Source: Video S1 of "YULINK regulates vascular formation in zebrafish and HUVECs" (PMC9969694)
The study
The authors reduce YULINK in zebrafish embryos by injecting an antisense morpholino at the 1-4 cell stage, and in cultured human umbilical vein endothelial cells with shRNA, and test what the gene does in blood vessels.

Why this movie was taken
It is part of the first description of vessels and circulation in living embryos, comparing wild type with YULINK morphants. Embryos are double transgenic Tg(fli1:EGFP; gata1:DsRed): endothelial cells are green and erythrocytes are red. Two panels side by side show the trunk and tail region. The panels carry no labels; wild type is probably left and morphant right, but this is not stated. The text gives 24 hpf (hours post-fertilization) for wild type; the morphant's age in the movie is not given. Frame interval and total duration are not stated, and no clock is printed. Scale bar 200 µm in each panel. Individual vessels are not marked.

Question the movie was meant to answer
How are the vessels arranged, and how do red blood cells move through the trunk and tail, in each embryo, and do the two differ?

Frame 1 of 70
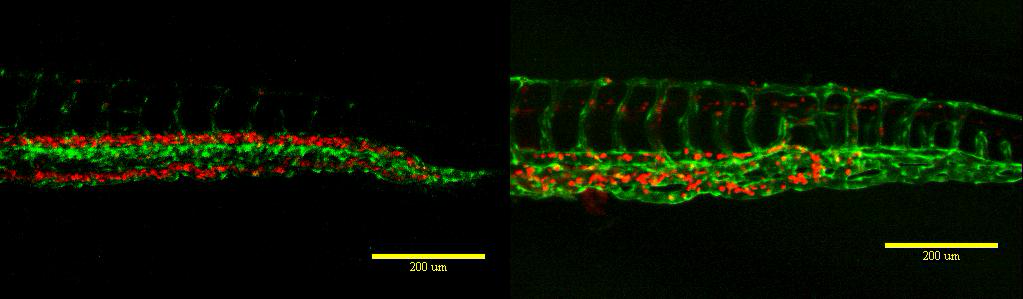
The system is the zebrafish trunk and tail circulation. The heart drives blood tailward through the dorsal aorta beneath the notochord; it turns in the tail and returns through the caudal vein and its plexus. Intersegmental vessels run dorsally between the somites and join along the back as the dorsal longitudinal vessel, giving blood a side route once they have lumens. Here fli1:EGFP marks endothelium and gata1:DsRed marks erythrocytes, so the movie can test whether reducing YULINK alters vessel layout, blood flow or both.

In the left embryo, probably wild type, erythrocytes densely fill two long tracks, the aorta and the ventral vein, separated by a band of endothelium and converging near the tail tip. Its intersegmental vessels are faint and broken in signal, but several reach the back, where a few erythrocytes already sit. A short horizontal endothelial strand lies beside one of them at mid-height, probably at the horizontal myoseptum.

In the right embryo, intersegmental vessels reach a nearly continuous dorsal vessel, except the two tailmost, which end short. Irregular cross-links, also near mid-height, join some of them, and a broad, meshed venous plexus surrounds the gaps. Erythrocytes crowd the plexus and become scarce beyond a cluster partway along the tail. In other embryos the plexus starts as a mesh whose tailward part is still unperfused, and by 48 hpf most blood cells run in the aorta and the most ventral vein [PMC10706262]. By that measure the right embryo looks less mature, from younger age or delay. One frame cannot show which cells are moving.

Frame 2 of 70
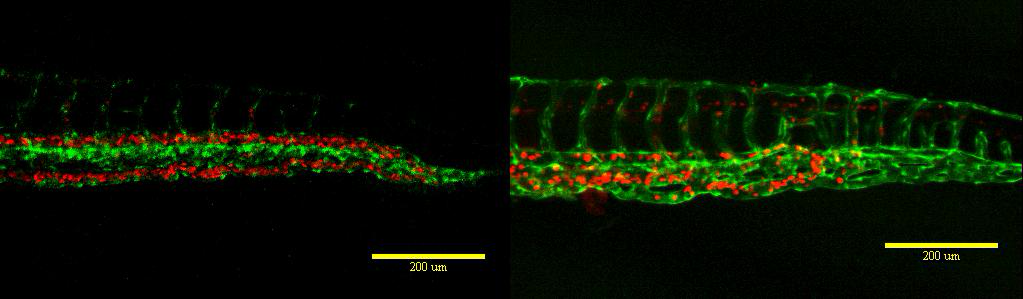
Blood is flowing in the left embryo's aorta and ventral vein: erythrocytes have been reshuffled along both tracks while the surrounding endothelium stays put. Some aortic cells now look like slanted streaks, probably because they moved while being scanned. Cells are too crowded to match between frames, so direction and speed remain open.

Erythrocytes also occupy new positions in at least two of its intersegmental vessels. In one, a cell near the dorsal end has faded and two others appear lower down. At least some vessels therefore probably have lumens wide enough for blood cells, and their broken outline may reflect weak or out-of-focus fli1:EGFP. In other embryos carrying these two reporters, erythrocytes were not seen in intersegmental vessels before venous sprouts, which emerge at about 30-32 hpf, had connected to them [PMC6737902], so this embryo is probably older than 24 hpf.

In the right embryo, arterial and venous blood move in opposite directions, as a working circuit requires: aortic erythrocytes shift tailward by roughly 50 µm in one frame while a venous train shifts headward by about 25 µm. The cluster partway along the tail persists, with few cells beyond it, which fits either a turning point for blood or local stalling. Its vessel layout, including the cross-links, is unchanged.

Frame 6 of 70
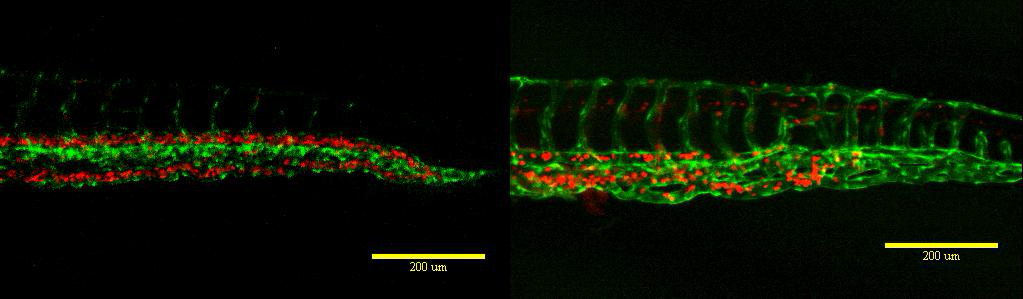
In the right embryo, venous blood is returning headward. A train of erythrocytes in the ventral plexus moves together toward the head by roughly 100 µm over four frames. More cells gather behind it, beside the persistent tail cluster. That favours a turning point that keeps passing cells on, although part of the cluster barely shifts and may be held up.

Its side route is also perfused. One erythrocyte creeps tailward along the dorsal vessel, while a cell in an intersegmental vessel appears to descend, as in venous drainage. At the irregular cross-link, a cell seems to climb from the aorta and turn into the link, so this extra connection probably has an open lumen. A row of DsRed-positive spots between the intersegmental vessels stays fixed; these could be trapped erythrocytes or non-circulating signal.

In the left embryo, crowded erythrocytes keep reshuffling in both main vessels, but enter intersegmental vessels only intermittently. Without a frame interval or matched ages, flow speeds cannot be attributed to YULINK.

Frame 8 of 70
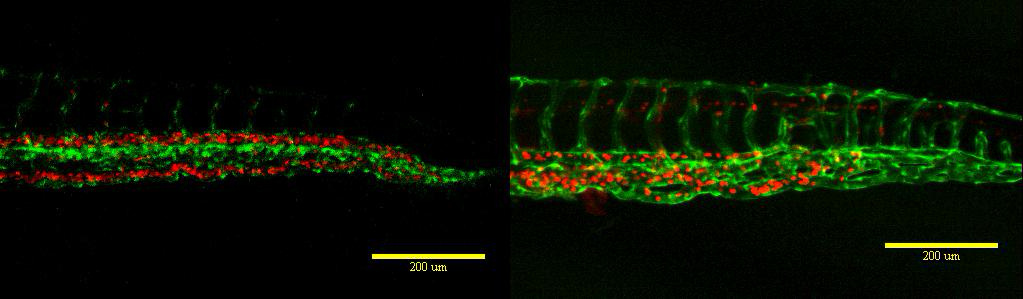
In the right embryo, the persistent tail cluster is emptying headward, which supports a turning point where blood gathers before draining rather than a fixed blockage. A packed batch of erythrocytes leaves it and runs along the ventral channel, its front advancing roughly 60 µm in two frames. The upright column of cells behind it thins, and the earlier train ahead spreads out. Cells may bunch because the plexus narrows or branches here, or because flow is pulsed; this stretch cannot separate those.

Just headward of the cross-link, an erythrocyte appears to climb one intersegmental vessel over successive frames, as expected of an arterial connection. Another cell again seems to rise toward the cross-link, strengthening the case for an open lumen there. The row of spots between the intersegmental vessels still has not moved.

In the left embryo, erythrocytes reappear in at least two intersegmental vessels that looked nearly empty one frame earlier, so these carry cells intermittently. Vessel layout is unchanged in both.

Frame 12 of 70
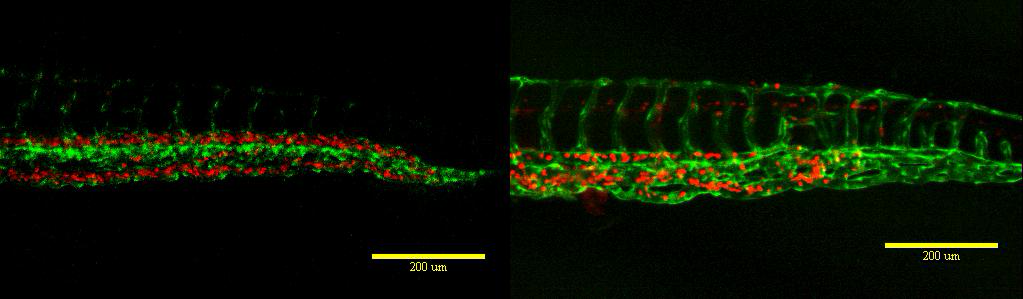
In the right embryo, one erythrocyte now traces the arterial side route. The cell noted earlier climbs its intersegmental vessel, passes into the dorsal vessel and turns tailward, covering roughly 10-25 µm per frame. This confirms that the vessel has an open lumen and carries blood upward here, so its junction with the dorsal vessel is functional. Another cell again rises toward the irregular cross-link.

The venous batch keeps advancing headward by about 20 µm per frame and loosens as it goes, probably because cells take different speeds or channels through the plexus. Behind it, the tail cluster is dense again, so the emptying I described was only one phase: the turning point fills and drains repeatedly. A short train of aortic erythrocytes appears to run tailward just before this refilling and probably supplies it.

In the left embryo, both main vessels keep reshuffling while intersegmental vessels carry few cells, so their perfusion remains intermittent.

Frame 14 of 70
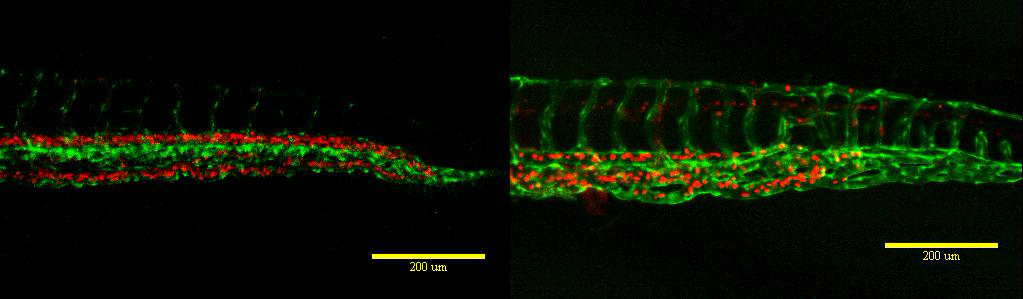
In the right embryo, a second intersegmental vessel, headward of the one traced earlier, now proves to carry blood upward. One erythrocyte climbs it by roughly 20 µm, then only about 6 µm, toward its junction with the dorsal vessel, while another sits at its mouth beside the aorta, about to enter or just passing. The previously traced cell continues tailward along the dorsal vessel and also slows in the second step. Slowing in two vessels together suggests flow pulsed by the heartbeat, though drag at the junction could slow the first cell, and two steps are few.

At the turning point, the refilled cluster drains again, stretching from an upright clump into a slanted file along the ventral channel. Farther headward, erythrocytes stream below the gap in the plexus at about 15-20 µm per frame, so blood uses both channels around it.

In the left embryo, one intersegmental vessel shows a cell for a single frame; perfusion there remains intermittent.

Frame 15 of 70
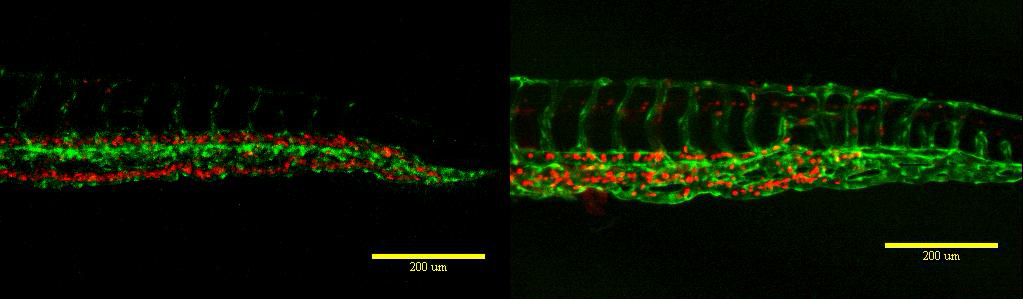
In the right embryo, the slow phase is shared by the main artery and its side routes, which strengthens the case for flow pulsed by the heartbeat. Aortic erythrocytes now advance only about 20 µm in a frame, well below their faster steps; the traced dorsal-vessel cell advances only a few micrometres and the climbing intersegmental cell barely moves. The tail cluster remains a slanted file along its draining channel.

In the left embryo, the aorta carries fewer clearly resolved erythrocytes than one frame ago. Its nearly continuous column has broken into clumps and dim patches, while the vein below stays well filled. Pulsed arterial flow could do this by spacing cells out or smearing them during the scan, so one frame does not show that supply has fallen.

Its venous side also looks less like a single tube than I first described. Erythrocytes bend around a fixed endothelial spot, and a few lie within the endothelial band between aorta and main vein in both frames. Both suggest a branching plexus with blood-filled side channels. A row of erythrocytes now lies along the back between two headward intersegmental vessels, with another cell at the top of the tailward one, so the dorsal vessel is probably open there. Their direction cannot be read.

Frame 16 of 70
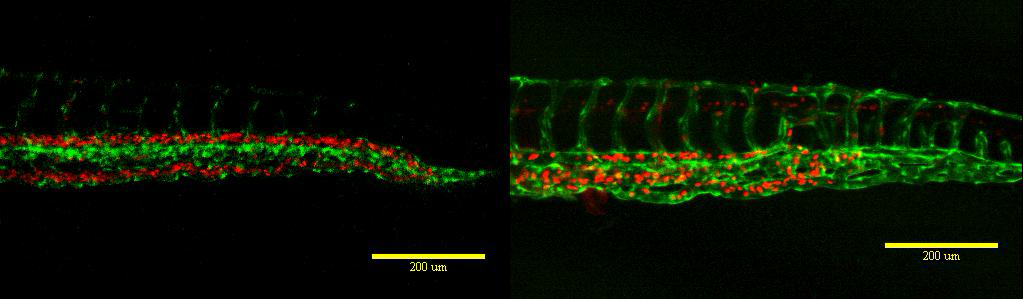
In the right embryo, the slow phase ends with a surge from the aorta. Aortic erythrocytes move roughly 60 µm or more in this step, about three times the step before; the intersegmental cell that had stalled seems to reach the dorsal vessel, and the traced cell in that vessel moves on tailward by roughly 10 µm. An erythrocyte is visible again climbing at the irregular cross-link. Slowing and then speeding up in artery and side vessels together is what a heartbeat would produce, although one cycle cannot give its rate. The turning point holds about as many cells as before, with some now on its aortic side.

In the left embryo, the aorta is densely filled with erythrocytes again, so the clumped, patchy column one frame ago was a passing phase rather than a lasting fall in supply. The vein now looks more broken instead. Cells arriving in pulses could cause both changes, although scan timing could contribute. In one headward intersegmental vessel, dim erythrocytes lie partway down, with another still at the back above it, while the cell near the next vessel's dorsal end has gone. These cells are too faint to match, so direction there stays open.

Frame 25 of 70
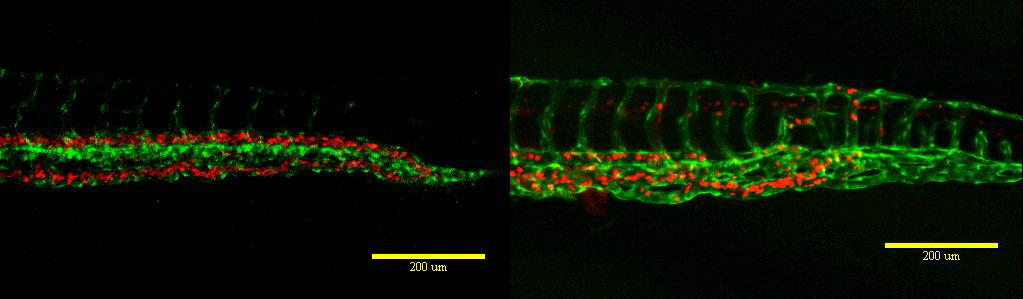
In the right embryo, one erythrocyte now follows nearly the whole side loop, so arterial and venous intersegmental vessels are functionally joined. It climbs the same vessel as the cell that had stalled, reaches the dorsal vessel, runs headward at about 25-30 µm per frame, then turns down the neighbouring vessel, which therefore drains blood here. The formerly stalled cell apparently also turned headward, so dorsal-vessel flow is not uniformly tailward as my notes suggested. Each stretch probably runs from an arterial inlet toward the nearest venous outlet, following the local pressure drop.

The aorta has now slowed and surged several times, about every five to six frames, and cells in the vein and side vessels tend to speed up with it. This regular rhythm is very probably the heartbeat, though without a frame interval it gives no rate.

Tailward of the cross-link, erythrocytes reach another dorsal junction and enter a descending vessel. Two cells now lie within the cross-link itself, strengthening the case that it is open. The turning point fills again, then drains headward as a dense file.

In the left embryo, the main vessels stay well filled; cells appear repeatedly in two headward intersegmental vessels and the dorsal vessel between them, without a traceable path.

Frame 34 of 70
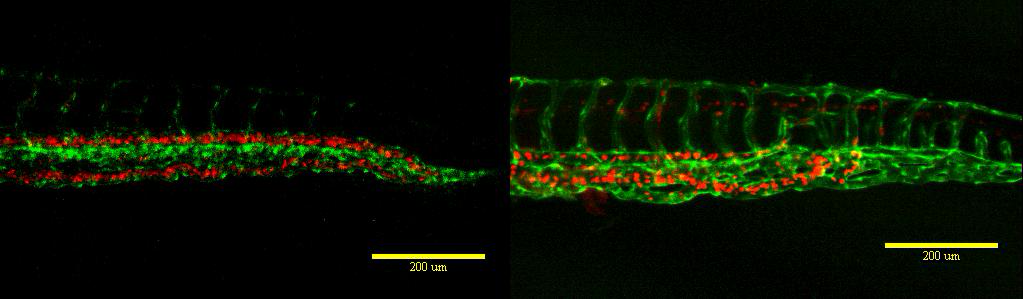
In the right embryo, the headward side route is working as a set of arterial inlets and venous outlets. Erythrocytes climb two adjacent intersegmental vessels near the head end of the field, one of them by roughly 40 µm in a single frame. At the first, a cell that reaches the dorsal vessel appears to run headward out of view. Other cells also move headward along that stretch, so its next outlet probably lies beyond the field. Two adjacent inlets mean that arterial and venous vessels need not strictly alternate, as is known in other zebrafish embryos.

Two vessels farther tailward, erythrocytes leave the dorsal vessel and descend one after another toward the vein, supporting drainage there. Near the cross-link, bright cells have cleared from the link and the descending vessel, so perfusion there is intermittent too. The turning point is filled again, with a file draining headward.

The left embryo is essentially unchanged.

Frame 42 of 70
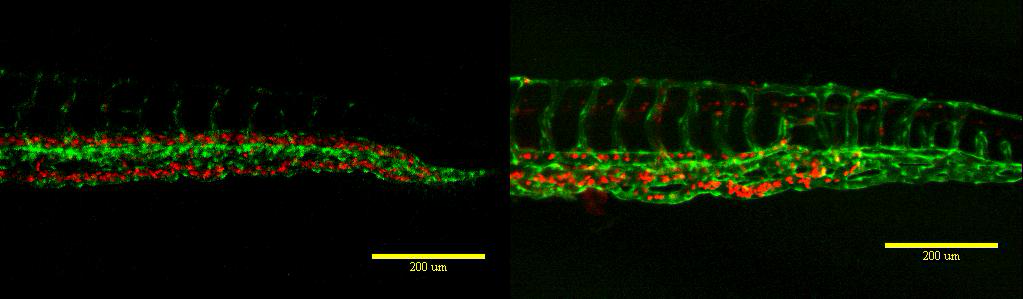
In the right embryo, a single erythrocyte seems to plug the side loop fed by the cross-link. One cell climbs about 20-30 µm per frame and turns into the link, but the next halts at the entrance and stays put to the end of the interval while aortic cells surge past. The cell already in the link then crawls at only about 1-2 µm per frame, and another farther along the loop, passing from the dorsal vessel into the outlet, slows to about 3-9 µm per frame. The halt outlasts a full fast phase of aortic flow, so it is not just the lull between beats, and slowing of the whole chain suggests these vessels lie largely in series. Erythrocytes are known to occlude narrow trunk vessels transiently in zebrafish embryos [PMC5747476].

The aorta also feeds the turning point directly. Erythrocytes arc ventrally past the base of the cross-link into the plexus and join the dense cluster, which drains headward as one packed batch at about 15-20 µm per frame, probably released unevenly from the turn.

In the left embryo, erythrocytes line one headward intersegmental vessel from its aortic base to the back and along the dorsal vessel in a single frame, strong evidence of a continuous lumen, with direction still open.

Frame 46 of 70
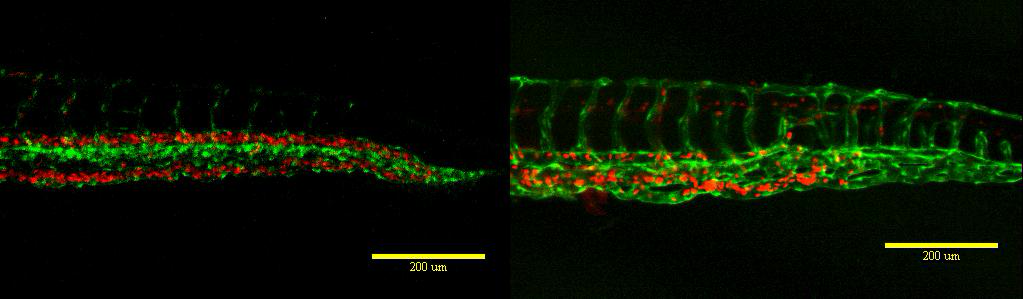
In the right embryo, the plug at the cross-link entrance lets go. The halted erythrocyte holds its place through most of the interval, then rises about 15 µm in the last frame as a clearly separate bright cell. Until then the cell in the link barely moves and the one in the outlet descends at only about 5-10 µm per frame; the link cell steps forward by roughly 10 µm as the plug moves. That timing supports the entrance cell as the cause of the slow loop.

The packed venous batch breaks up where the plexus forks around a gap, so branching probably disperses it. Its densest part runs headward at about 20 µm per frame. It feeds a slanted file into the upper channel and only a few cells into the lower one, which may have higher resistance. Farther headward, one erythrocyte traces a venous outlet: it creeps tailward along the dorsal vessel, speeds up, then turns down an intersegmental vessel.

In the left embryo, the aorta fills, thins and fills again. A row of erythrocytes appears along the back beyond the most headward intersegmental vessels, while more cells lie within two of them, so the dorsal vessel probably carries blood over several segments.

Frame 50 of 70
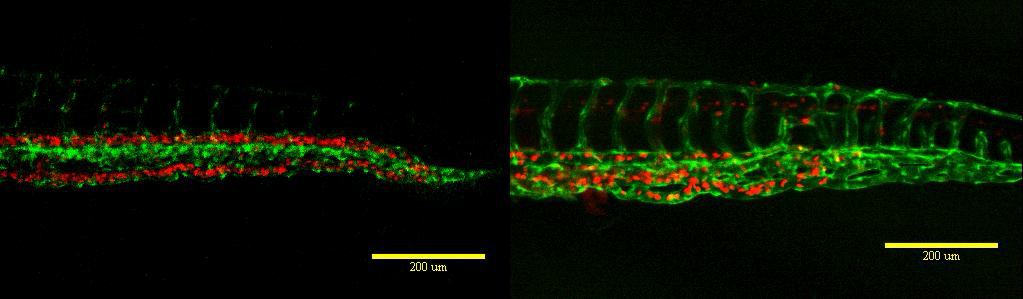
In the right embryo, flow through the cross-link loop resumes once its entrance is free. The released erythrocyte rises roughly 30 µm into the link; the cell ahead of it jumps about 45 µm out of the link to the dorsal vessel, and the cell in the outlet speeds up to about 20-25 µm per frame. The restart supports a plug that had held back the whole chain. The following cells then creep together, the one in the link at about 3-10 µm per frame and the one in the dorsal vessel little faster toward the end. Aortic and venous flow slow at the same time, so this lull is probably the heartbeat's slow phase, rather than a fault of the link alone. The venous batch has dispersed around the gap, and several cells now occupy the lower channel, weakening my claim that its resistance is higher.

In the left embryo, cells again line the dorsal vessel between two headward intersegmental vessels, while others change height within both. A cell low in the first, then higher, then along the back would fit an upward path, but matches this sparse could arise by chance, so direction stays unresolved. The aorta stays well filled.

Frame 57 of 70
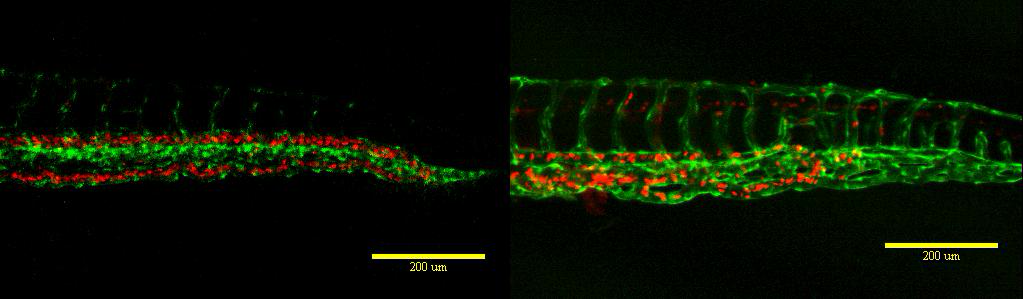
In the right embryo, the heartbeat times entry into side vessels. An erythrocyte waits at the mouth of one headward intersegmental vessel for about two frames while aortic cells slow to roughly 25 µm per frame; when the aorta surges again, a cell, probably the same one, climbs about 30-45 µm per frame toward the dorsal vessel. The wait is therefore probably the lull between beats rather than an obstructed mouth. The cell looks elongated near the top, either squeezed by a narrow lumen or smeared by its speed during the scan.

The cross-link probably feeds a complete loop. The cell that crept along it crosses its far part in a step of about 30 µm, rises to the dorsal vessel in the next, runs tailward and turns down the neighbouring vessel at about 15-30 µm per frame. That vessel therefore drains blood. The speed-up starts as aortic flow quickens, so the link is not uniformly slow.

The earlier venous batch has moved headward past the gap; the turning point refills, then sends out another file.

In the left embryo, the aorta thins and refills again; cells recur along the dorsal vessel, with no clear intersegmental path.

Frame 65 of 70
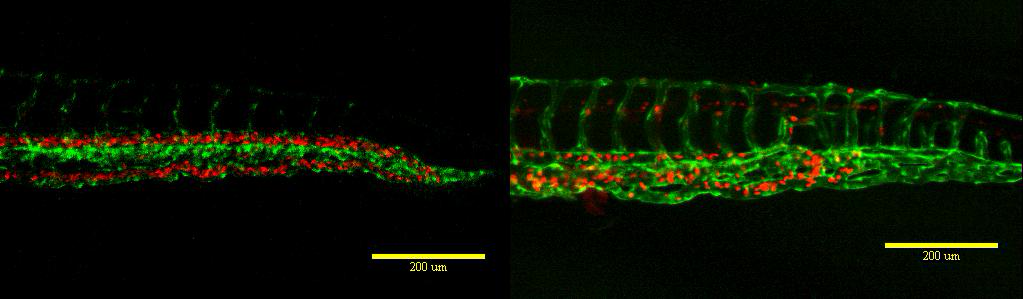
In the right embryo, two adjacent headward intersegmental vessels form a complete artery-to-vein loop. The erythrocyte seen climbing the first reaches the dorsal vessel, creeps tailward at only about 4-7 µm per frame, then jumps roughly 30 µm and descends the next vessel, which therefore drains blood here. Its creep falls in the slow phase of aortic flow and its jump coincides with the next surge, so the arterial pulse probably sets this pause. A dense venous batch below keeps running headward at about 20-30 µm per frame, perhaps because the pulse is damped by the time blood reaches the vein; a narrow lumen near the junction could add to the delay.

One vessel farther headward, a cell enters from the aorta and climbs about 50 µm in two frames, then less as the aorta slows, confirming another inlet. Cells linger again around the cross-link entrance and its corner, mostly in these slow phases, then move on. The turning point refills while the headward vein thins after the batch moves on.

The left embryo is essentially unchanged, with both main vessels carrying cells and brief appearances in the dorsal and intersegmental vessels.

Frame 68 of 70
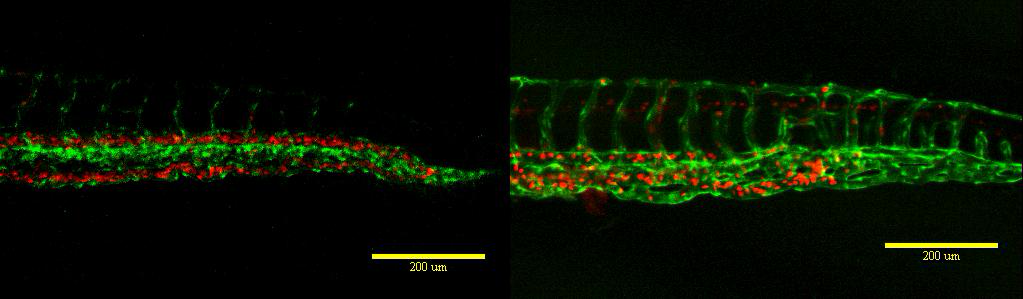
In the right embryo, the cross-link again feeds the tailward side loop. Two erythrocytes at its entrance turn into the link and at first advance slowly along it, during the slow phase of aortic flow; as the aorta surges, the link clears and bright cells appear in the vessel beyond and at its dorsal end. If these are the same cells, they rose roughly 30-50 µm in one frame, so their speed follows the pulse and need not mean a fixed resistance in the link. Another erythrocyte leaves the dorsal vessel and descends the next intersegmental vessel at roughly 15-30 µm per frame, supporting this vessel as the loop's outlet.

Farther headward, an erythrocyte climbs an intersegmental vessel slowly at first, then at about 25 µm per frame with the same surge, and reaches its dorsal junction. The turning point loosens as it drains headward, then packs again.

In the left embryo, dim erythrocytes appear in one intersegmental vessel, down to its aortic base, only in the last frame, and a cell appears in the most headward vessel too. They could be entering from the aorta, but direction stays open, while both main vessels remain filled.

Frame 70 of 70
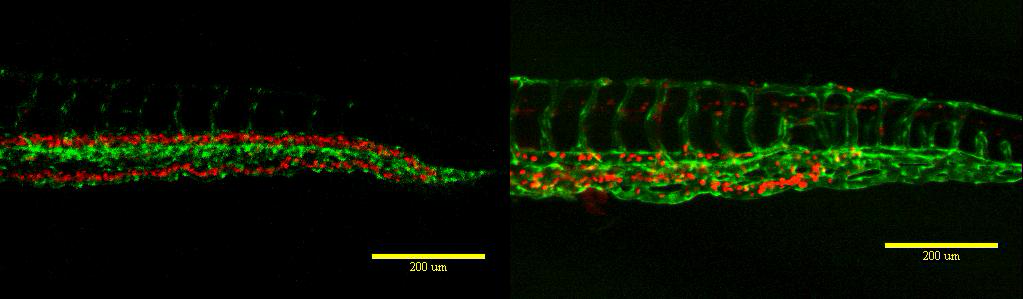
In the right embryo, the erythrocyte that reached the dorsal vessel beyond the cross-link now runs tailward at about 20-25 µm per frame toward the outlet vessel, supporting the loop fed by the link, though its descent is not seen. The headward cell beside its dorsal junction shifts only about 10 µm and fades; earlier cells also slowed or disappeared there, so local resistance or loss of focus is likely. The turning point again stretches from a clump into a dense file draining headward.

In the left embryo, the dim intersegmental erythrocytes vanish within one frame, leaving their direction unresolved, while the aorta ends densely filled.

Both embryos therefore circulate blood through main and side vessels. The right one has traceable side loops, a clear pulse and an irregular, blood-filled cross-link; the left carries most visible cells in its main vessels, with repeated but untraceable cells in headward intersegmental and dorsal vessels. Weak or out-of-focus fli1:EGFP in the left, unmatched ages and unlabelled panels prevent attributing these differences to YULINK. The perfused cross-link is the likeliest patterning defect, but the left also has a mid-height strand, without visible blood cells, and this is one embryo each.

